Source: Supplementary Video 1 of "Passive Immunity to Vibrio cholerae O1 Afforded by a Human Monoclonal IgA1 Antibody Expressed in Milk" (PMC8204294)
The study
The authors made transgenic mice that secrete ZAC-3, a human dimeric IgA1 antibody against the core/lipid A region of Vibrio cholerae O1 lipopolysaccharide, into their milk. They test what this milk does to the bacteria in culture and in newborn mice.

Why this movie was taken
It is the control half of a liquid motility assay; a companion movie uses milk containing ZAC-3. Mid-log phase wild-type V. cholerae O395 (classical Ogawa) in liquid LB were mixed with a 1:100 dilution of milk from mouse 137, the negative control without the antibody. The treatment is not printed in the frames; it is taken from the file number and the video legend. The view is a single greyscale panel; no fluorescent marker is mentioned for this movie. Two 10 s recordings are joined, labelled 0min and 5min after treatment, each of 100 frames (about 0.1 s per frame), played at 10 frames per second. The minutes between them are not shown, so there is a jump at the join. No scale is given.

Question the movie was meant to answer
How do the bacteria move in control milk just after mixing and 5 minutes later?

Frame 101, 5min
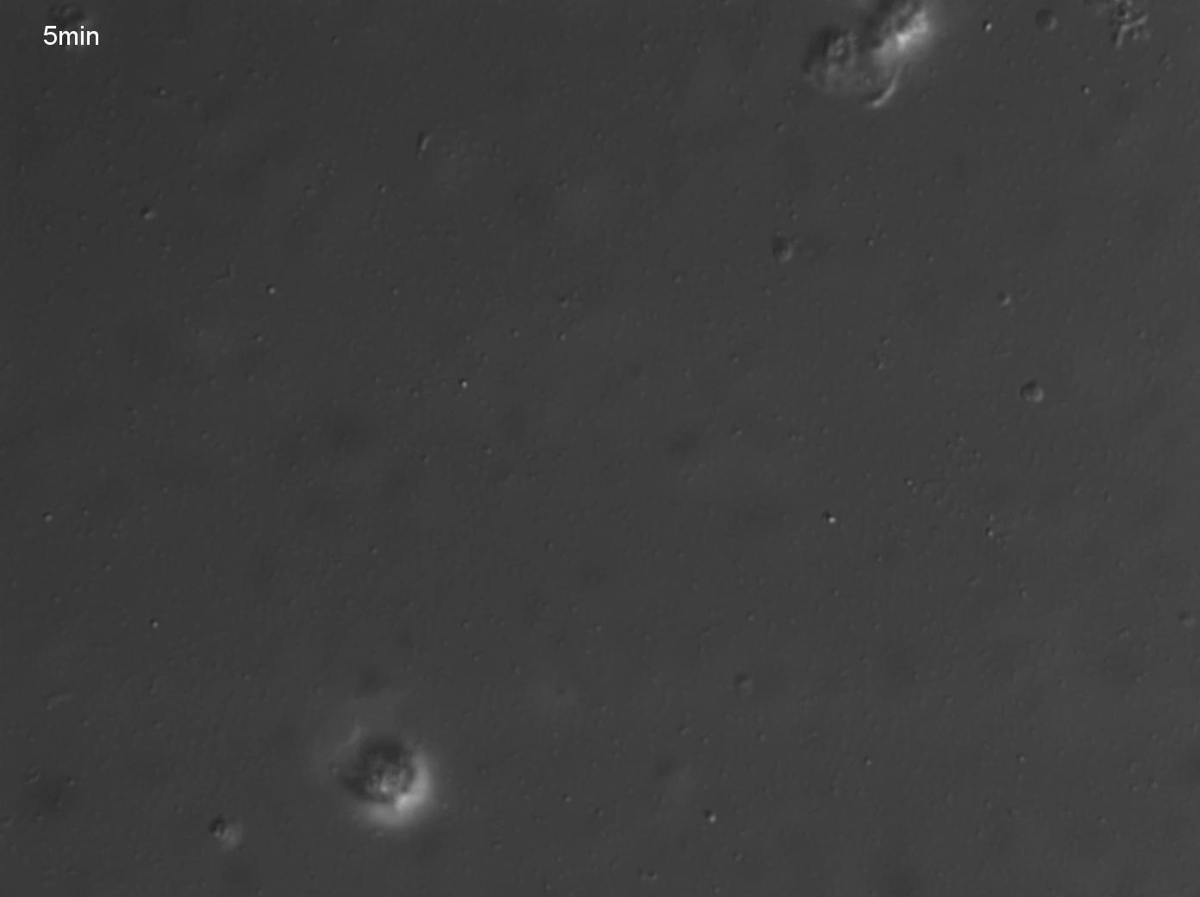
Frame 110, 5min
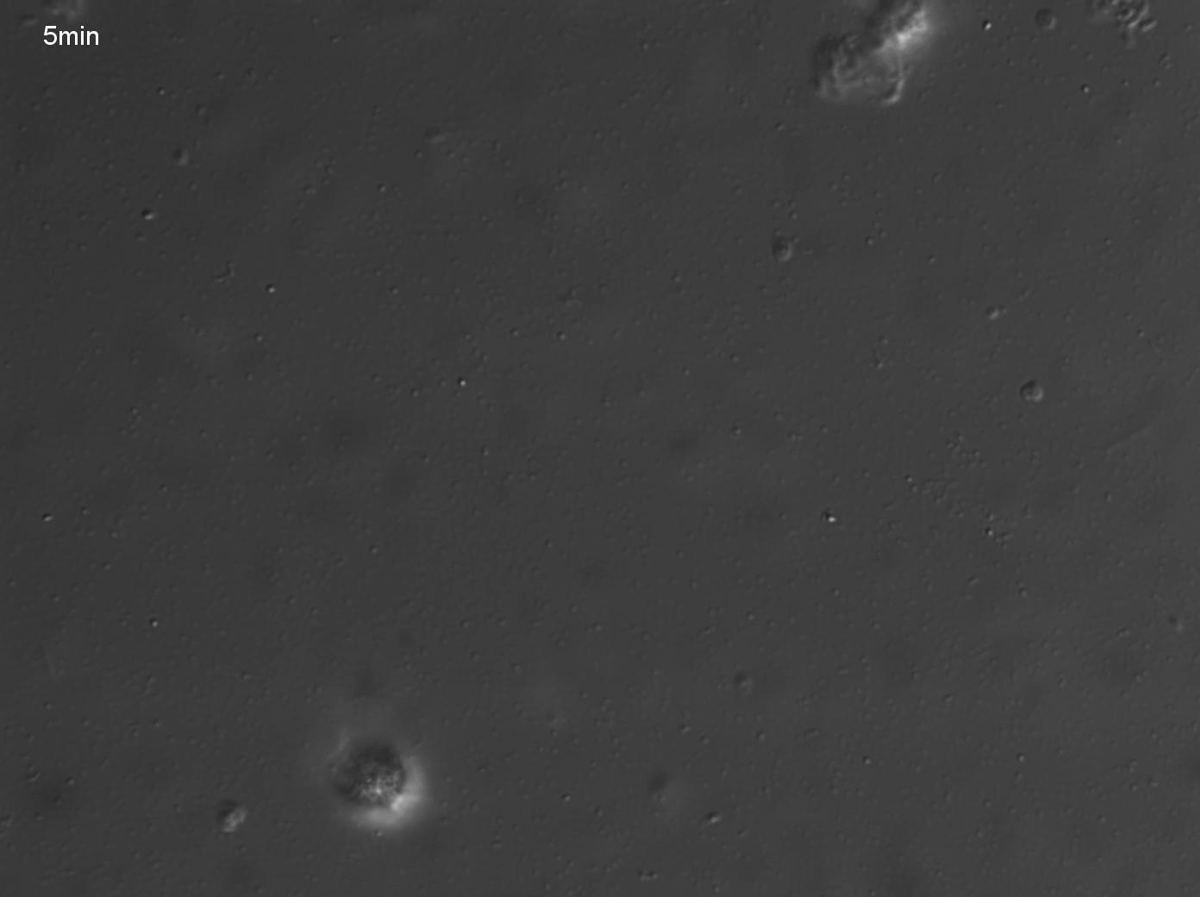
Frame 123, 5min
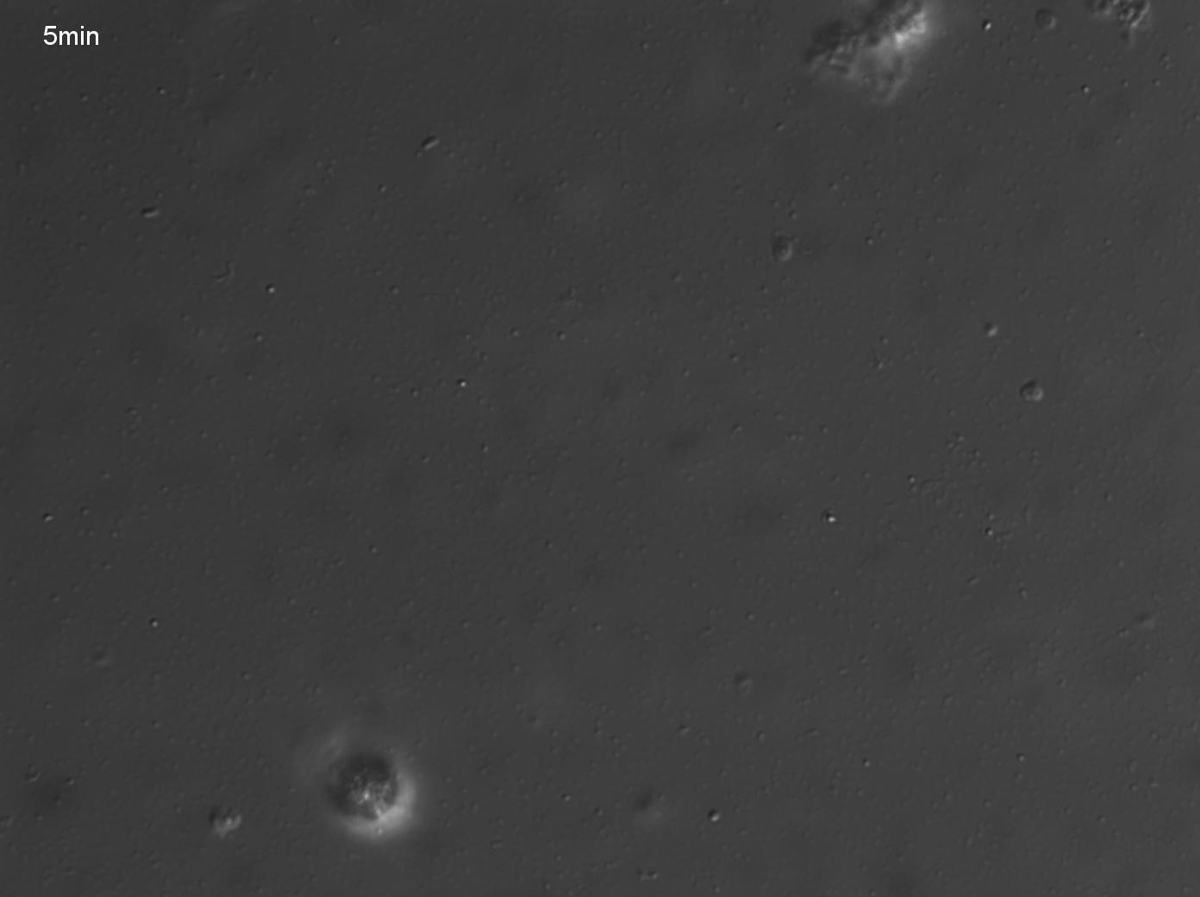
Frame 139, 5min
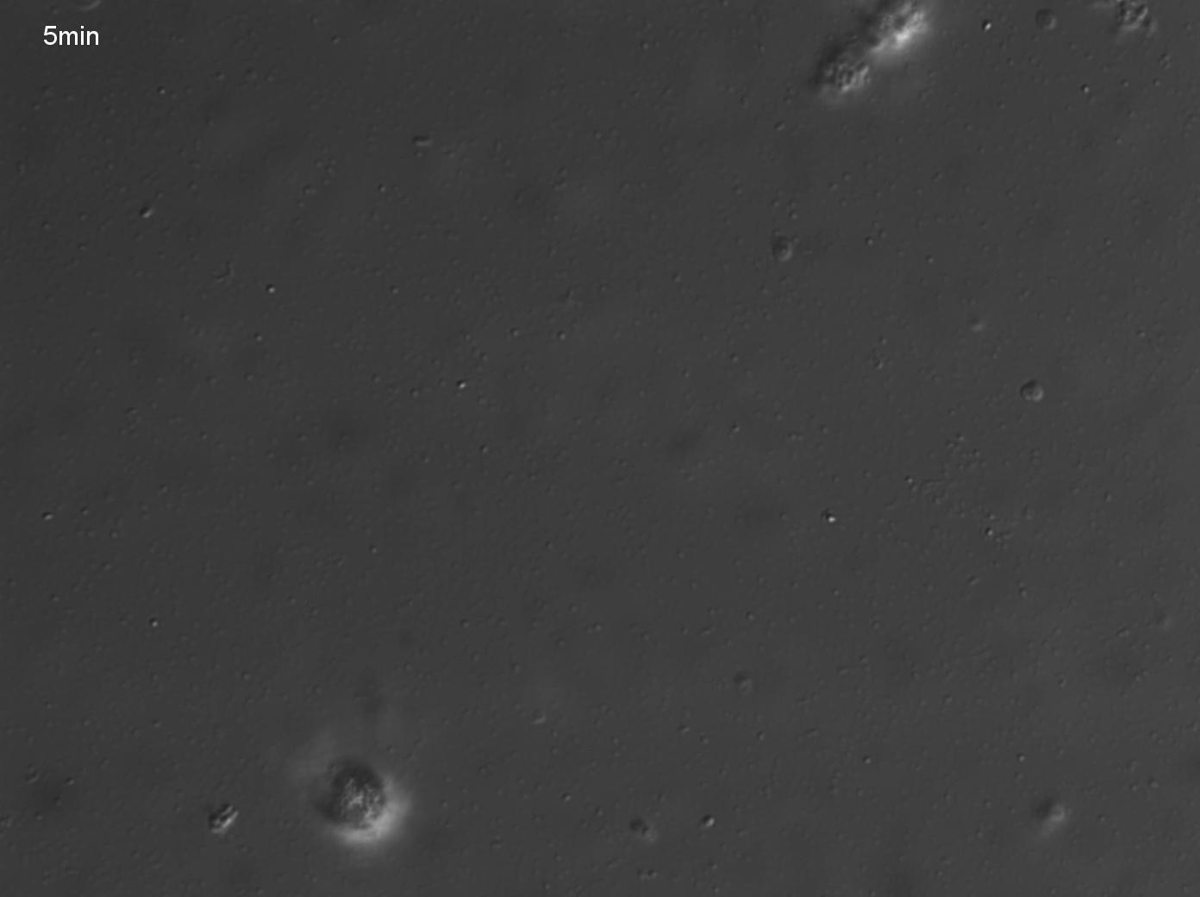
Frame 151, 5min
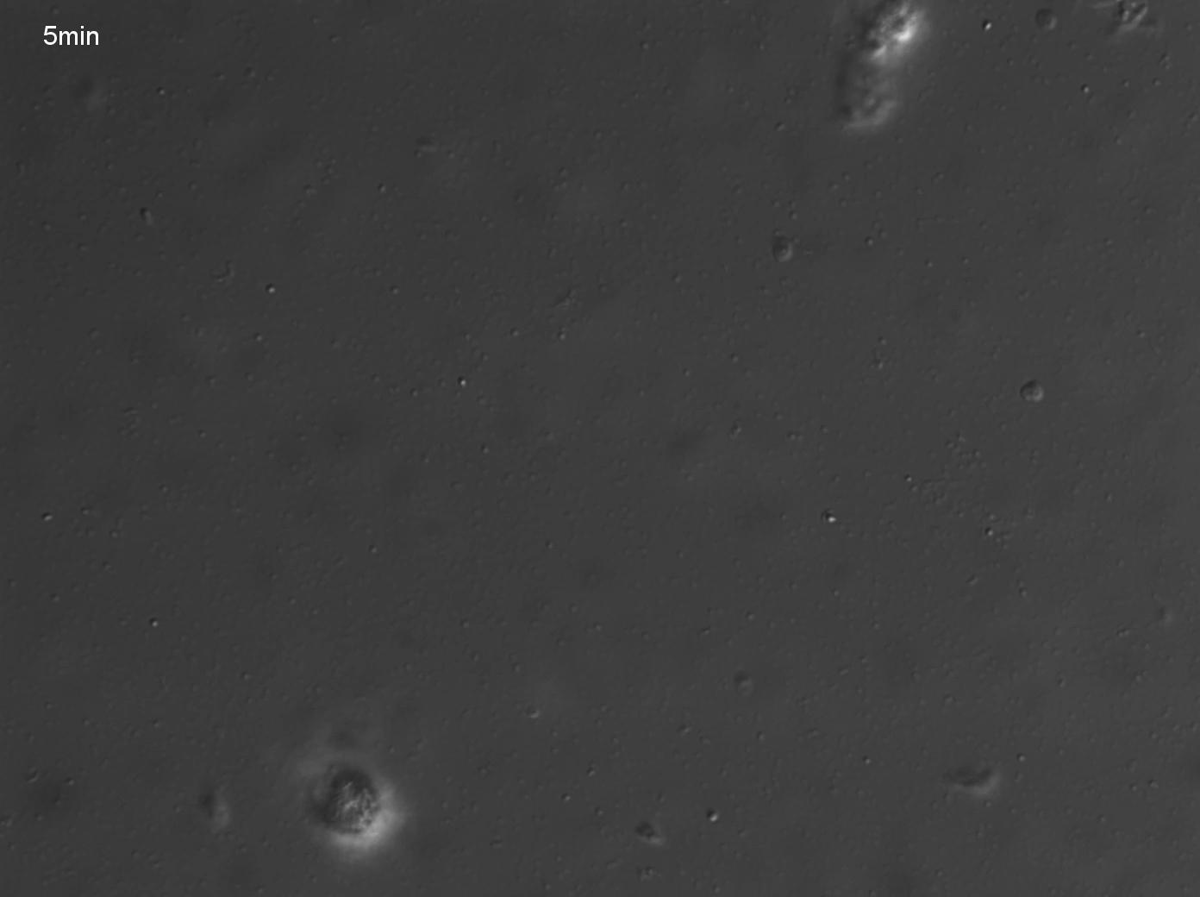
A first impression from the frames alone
Free swimmers become rare but do not slow: the loss looks like removal of cells, not gradual weakening. Seen: many fast streaks at 0 min, few at 5 min, yet the remaining ones cover a similar number of body lengths per frame. Granular masses and small clusters are present only in the second recording. Established: progressive motor or envelope damage would usually slow much of the population, whereas capture removes cells and leaves the others unchanged. Inference: control milk or the culture itself may capture cells all-or-none while sparing motors. One possibility absent from the notes is autoagglutination by toxin-coregulated pili, known in classical O395 under pilus-inducing conditions. Ordinary milk antibodies and casein or fat are others. Low milk antibody carry-over in mouse 137 should also be excluded.

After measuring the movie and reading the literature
Free cholera swimmers scarce in control milk; clumps appear
In the one recording of antibody-free milk, freely swimming cholera bacteria are about 16 to 31 times rarer in the focal plane after five minutes, the two or three that could be measured are not slow, and eight clumps or masses have appeared, at least three of which move or turn as if cells in them still swim; that the missing cells are in the clumps, and why, is untested.

What cannot be shown comes first. There is one control-milk movie, one field and one focal plane, with no depth scan and no LB-only movie. Loss of cells from the whole sample, and a role for milk, are therefore untested.

What is seen is clear. Just after mixing, the field is crossed by curved swimming tracks. Five minutes later, over the same glass, fast streaks away from the masses have fallen from 10.2 to 0.33 per frame, or from 19.1 to 1.22 at a more sensitive threshold. The missing cells have not become still rods on the glass, as in the ZAC-3 movie. The few swimmers left are not slow: seven steps of 40-59 pixels, from two or three cells, against a median of 44 at the start. That is too few to describe the population.

Eight clumps or masses are present at 5 min and none was evident before. Rods are plain in two. At least three move as if driven by living cells: one follows a curved path, one turns its rods from frame to frame, and one tumbles. But the large sphere and another cluster drift slowly together, as passive bodies would, and the sphere largely keeps its pattern when its drift is removed. It may be a milk cell or curd.

I judge that cells joined clumps without their motors stopping (about 50%). That the missing cells are in the clumps is inferred; the clump area, about 71 cell outlines, is only of a plausible order. The chief rival is sampling (about 33%), because focus shifted towards the glass. Imitating defocus leaves 5.5 streaks per frame, well above 0.33, but does not replace a depth scan. Gradual weakening is poorly supported.

The paper does not report this. Its legend says cells remain motile. Figure 5A plots about 87% then 79% motile, a fraction blind to falling numbers. Figure 2C shows no agglutination by this milk, but sixteen-fold more dilute. The homogenate control forms no masses; whether its swimmers decline depends on the threshold.

The nearest known result is motility-driven IgA clumping of Salmonella. V. cholerae also aggregates in liquid late in growth, and anti-LPS antibody stops O395 even without clumping. What remains new is one unreplicated case of early clumps with moving cells without the specific antibody. Counts through depth, with several milks and LB alone, would decide it.

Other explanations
1. Sampling: focus moved towards the glass, and settled or drifting bodies entered the field (about 33%). For: focus shift; milk granules rise in V1 and V2 (219 to 3357, 700 to 3510 spots, a check, partly sharpness or compression); sphere and lower-mid cluster drift together. Against: coarse-scale motion power also falls about 6- to 10-fold and the blur test leaves a large gap; swimming vibrios usually stay common near glass (established knowledge).
2. The sphere is a milk cell or curd, not a bacterial clump (about 50% for the sphere; compatible with capture). For: round, granular, halo, keeps its pattern (0.77) while drifting.
3. TCP autoagglutination or clumps already in the culture (about 10%, not exclusive of capture). For: known for TCP (abstract). Against: cells grown in LB at 37 C with aeration, not the usual inducing condition; V3 lacks masses. No pilus data.
4. Gradual motor or envelope damage (about 4%). Against: remaining cells at 40-59 px per frame and active clusters; only 2-3 free cells measured.
5. ZAC-3 carry-over or swapped labels (about 3%). Against: V1 clips share one field; V1 starts motile and V2 arrested, as Fig 5A. Other mouse antibody in m137 milk is not excluded, but anti-LPS antibody usually stops swimming.

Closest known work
Nearest: PMC10232770 (opened by keyword): IgA agglutination of Salmonella needs motility for rapid onset and clears free cells; untreated controls stay suspended. Same: collision-driven loss of free cells to clumps. Differs: species, specific antibody, 20-30 min. Left as new: clumps with moving cells at 5 min in V. cholerae with milk lacking the specific antibody, in one movie.
PMC5749738 (opened by keyword): ZAC-3 IgG agglutinates O395 and stops over 90% of swimming in 5 min. Differs: antibody, arrest.
PMC7683404 (opened by keyword): anti-OSP antibody stops O395 swimming even without clumping; the reverse.
PMC6351105 (opened by keyword): V. cholerae aggregation in liquid completes within 30 min, but at 19-22 h of growth.
PMC12919922 (opened by keyword): ZAC-3 in milk by mRNA; nothing on control-milk clumping in the passages found.
Abstracts only: PMC8609355, flagellar entry of cells into V. cholerae aggregates; PMC3622680, TCP autoagglutination.
Searches on milk and aggregation found no report of non-immune mouse milk clumping V. cholerae.

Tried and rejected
Different fields joined: rejected. Swapped labels: unlikely. Simple blur: insufficient. Loss during the first 10 s: none. My earlier claim that the masses in general move actively was too wide: the sphere and lower-mid cluster look passive, so it is now at least 3 of 8. My earlier claim that V3 keeps its moving count was threshold-dependent and is withdrawn. V2 streak counts reflect passive flow. Automatic paths for the left and upper-left bodies were unreliable, so these were judged by eye.

